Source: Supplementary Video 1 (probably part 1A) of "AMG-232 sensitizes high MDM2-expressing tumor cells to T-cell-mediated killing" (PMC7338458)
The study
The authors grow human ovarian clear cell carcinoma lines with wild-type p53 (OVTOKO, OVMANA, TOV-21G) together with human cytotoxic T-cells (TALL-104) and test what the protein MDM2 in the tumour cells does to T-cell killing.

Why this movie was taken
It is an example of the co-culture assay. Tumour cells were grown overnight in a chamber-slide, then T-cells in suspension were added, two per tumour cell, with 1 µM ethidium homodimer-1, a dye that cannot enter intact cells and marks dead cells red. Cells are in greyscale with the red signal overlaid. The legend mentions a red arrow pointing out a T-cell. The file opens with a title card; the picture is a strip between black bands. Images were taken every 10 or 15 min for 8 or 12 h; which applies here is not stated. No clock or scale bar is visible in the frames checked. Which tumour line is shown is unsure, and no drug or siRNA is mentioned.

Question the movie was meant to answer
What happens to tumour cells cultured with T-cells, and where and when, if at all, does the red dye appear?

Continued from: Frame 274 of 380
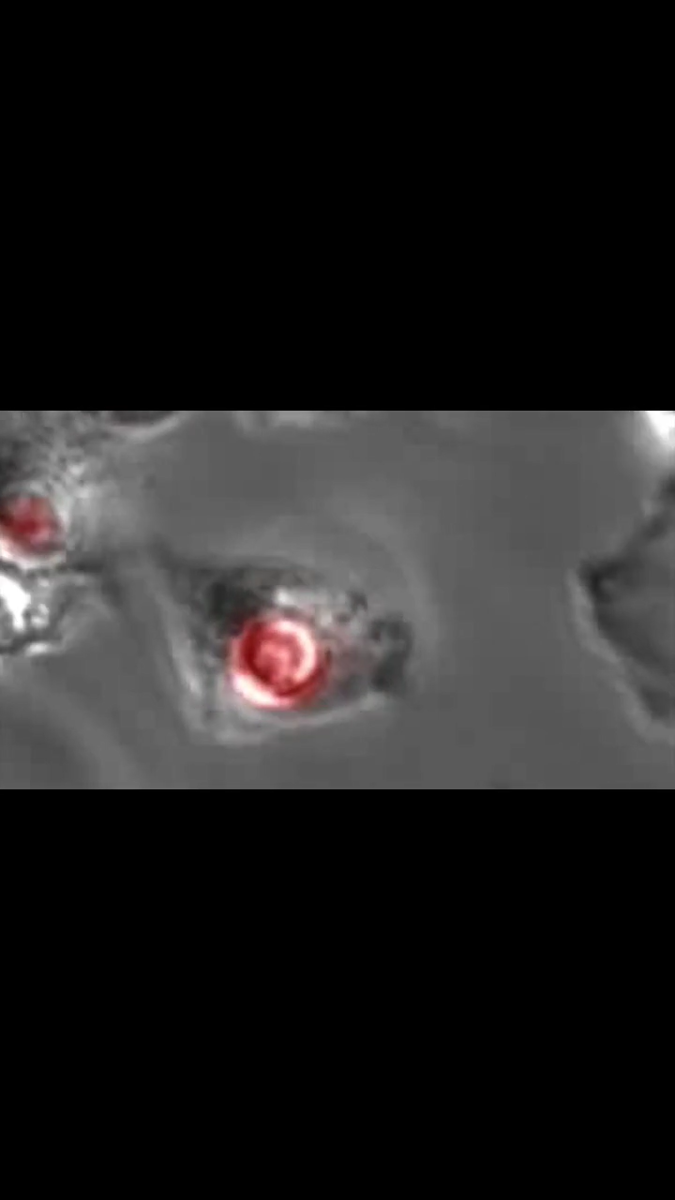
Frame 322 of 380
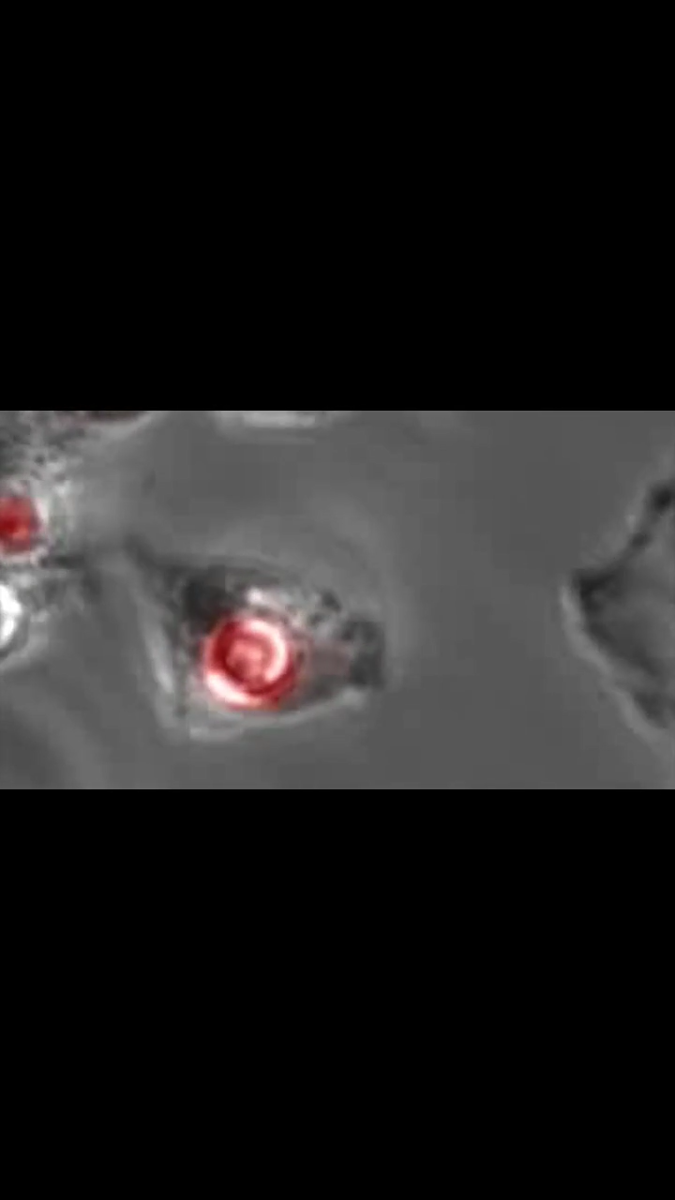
A live T-cell, probably the one that left the corpse, explores the neighbouring spread cell and moves on without visibly killing it. It reappears over the neighbour's upper margin, flattens across its pointed corner, then passes along the lower margin and out of view, in contact for four successive images, or at least 30 to 45 min. Afterwards the neighbour keeps its angular outline and excludes ethidium homodimer-1. Touch alone is therefore not enough for prompt membrane failure, and with the earlier contact on the same cell simple brevity is a weak explanation. The contact may have been too weakly adhesive or too mobile to form a lethal synapse, the T-cell may have spent its granules, or the cell may have taken sublethal damage: in other solid-tumour targets single T-cell contacts often fail and damage adds up over several (PMC8410835). Delayed death remains possible, and much of the neighbour is out of view.

The first tumour cell remains a fixed, strongly stained corpse. Stain in the second dead body strengthens further. Beside it, the granular cell still rounds and flattens without staining, so it is alive and active.

A very faint dye tint, about a tenth of the corpse's signal, grows in a cell cut off by the upper edge. It could be another membrane failure, but too little is visible to assign a cause.

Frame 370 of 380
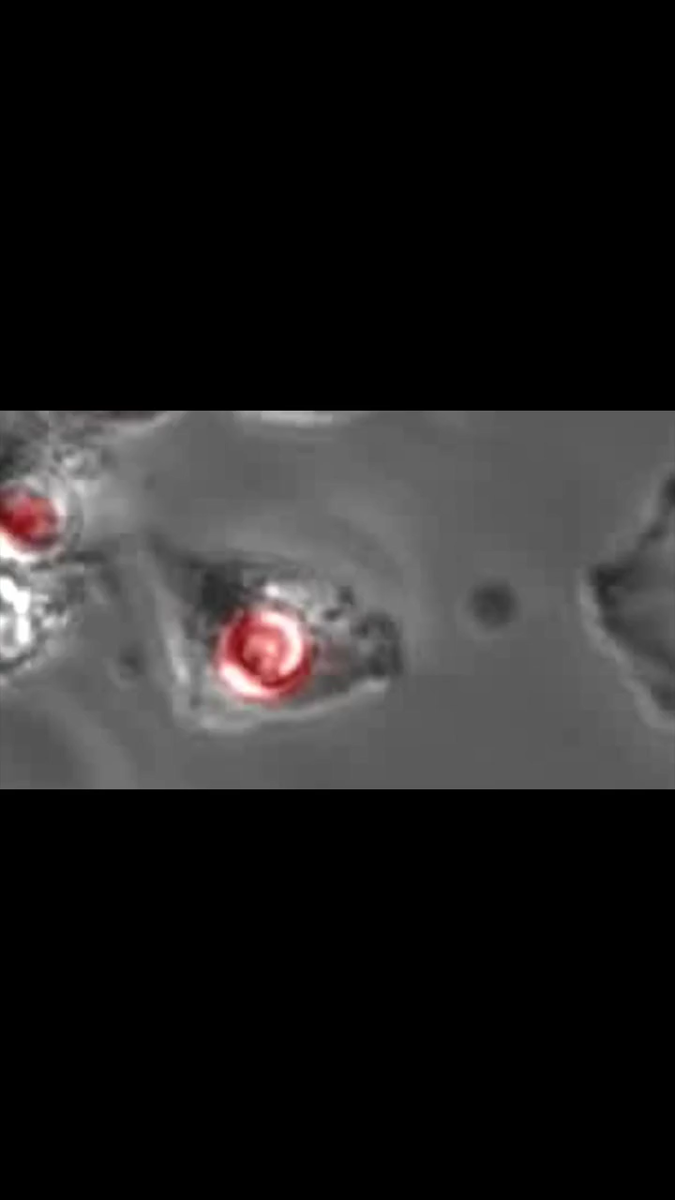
The co-culture passes this stretch with its first victim unchanged and no clear new membrane failure. The first tumour cell keeps its compact, strongly stained nucleus and attached outline, as expected of a corpse with no working cytoskeleton. The neighbouring spread cell, touched earlier by a T-cell, still excludes ethidium homodimer-1 and keeps its angular edge, so any delayed killing there remains unseen. Stain in the second dead body has stopped rising, as if its DNA were near full or the display near its limit.

The unstained granular cell beside that body keeps reshaping its lumpy margin. It could be an active T-cell or a rounded, perhaps blebbing tumour cell; part of it is out of view, so its identity stays open, but continued reshaping with dye excluded means its membrane is still intact.

Dark, blurred round bodies appear briefly in different places, including off the corpse's tip and then in the gap. They are probably out-of-focus floating cells or debris, not T-cells crawling to new targets. The faintly tinted cell at the upper edge stays unresolved.

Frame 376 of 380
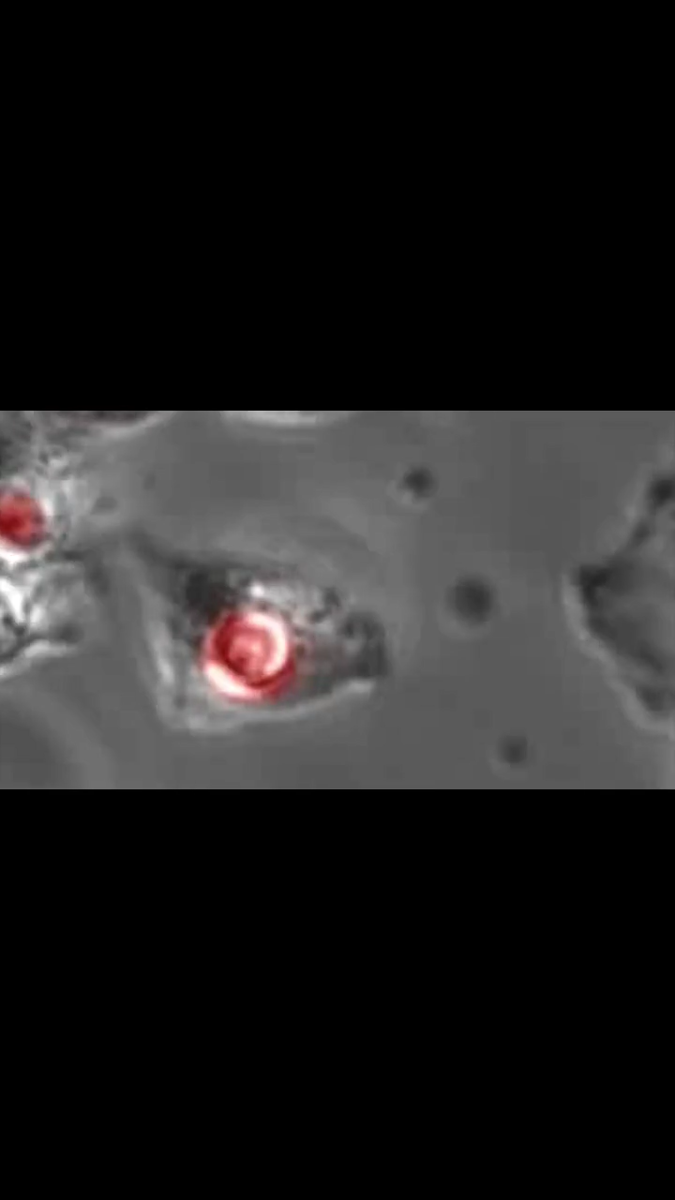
The granular cell beside the second dead body is the only cell clearly remodelling: it goes from rounded and bright to flatter and dimmer, and spreads a thin, angular edge toward the corpse. It still excludes ethidium homodimer-1, so it probably retains a working cytoskeleton and an intact membrane. Flattening argues against steady apoptotic collapse, but its identity remains open because part of it is out of view.

The first tumour cell is unchanged apart from field drift. Its condensed nucleus stays strongly stained inside an attached, unfragmented outline, consistent with early membrane failure leaving a fixed remnant. The neighbour touched by a T-cell remains spread and unstained, so no delayed kill is seen there.

More blurred, unstained round bodies hang over the gap, probably floating cells or debris above the focal plane. Overall, the movie supports one contact-associated death and a surviving, mobile T-cell, but without a tumour-only control it cannot prove that the T-cell was the cause.

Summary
TALL-104 T-cells must touch a tumour cell to kill it by perforin and granzymes; ethidium homodimer-1 then marks nuclei once the membrane fails. A title card fills the movie until about frame 90. The rest holds 48 separate images, most shown for six frames, which fits 8 h at 10 min or 12 h at 15 min. At frame 91 a T-cell already lies against a spread, unstained tumour cell. In the next image (frame 100) dye enters that cell's nucleus, and by frame 118 the signal is at its plateau; the nucleus shrinks and rounds while the cell stays attached and the T-cell excludes dye. The T-cell works along the corpse until frame 232, then crosses to a neighbour within one image (frame 238). The corpse's far end collapses two images later. A live T-cell, probably the same one, moves over the neighbour until frame 298, yet its visible part stays spread and unstained to the end. A second, compact body at the left edge takes up dye slowly, from about frame 154 to about frame 300, its identity and cause unknown.

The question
Partly answered. One tumour cell in contact with a T-cell dies: dye is absent at frame 91, appears at frame 100, one 10 or 15 min step later if no images were skipped, and fills its nucleus by frame 118. Dye later appears in a second body at the left edge (from about frame 154) and very faintly in a cell at the upper edge (clearest by frame 322). The neighbour touched by a T-cell shows no dye. Contact before death fits T-cell killing but does not prove it: the T-cell's arrival was not filmed, so the delay from contact to death is unknown, and there is one clear pair. This movie has no tumour-only field. In a companion movie, stained objects in one TOV-21G field with T-cells rise from about 5 to about 15, against none to 2 in a field of TOV-21G alone and none in OVTOKO alone. That makes spontaneous death less likely, though the line shown here is unsure and those counts may include dead T-cells.

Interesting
1. The tumour cell stains while still spread, without visible blebbing, in about four images; its tip blunts as dye enters and its nucleus condenses. The second body needs over twenty images. The first could mean lytic perforin, or granzyme B cutting gasdermin E, which can cause lysis in cells that express it (PMC7794676). Moderate confidence in the order, low in the mechanism. Test: image every minute with a caspase reporter and annexin V, with perforin, caspase or gasdermin E blocked.

2. The T-cell stays on the corpse for about 22 images after dye entry, roughly 3.5 to 5.5 h, then leaves within one. T-cells also linger on dead fibroblast-like targets (PMC8410835). Slow detachment could limit serial killing. Confident of the lingering, unsure why. Test: track many pairs with a calcium reporter, and block LFA-1 or caspases.

3. The neighbour survives T-cell contact spread over about ten images, probably by the same cell and partly out of view. Brevity alone is a weak explanation; the T-cell may have been depleted of granules, the target resistant, or the damage sublethal, as in other solid-tumour targets where several hits must add up (PMC8410835). Low confidence, since much of it is out of view. Test: add a calcium reporter to the tumour cells and label granules, track T-cells over wider fields, and compare number of contacts and MDM2 or p53 level with fate.

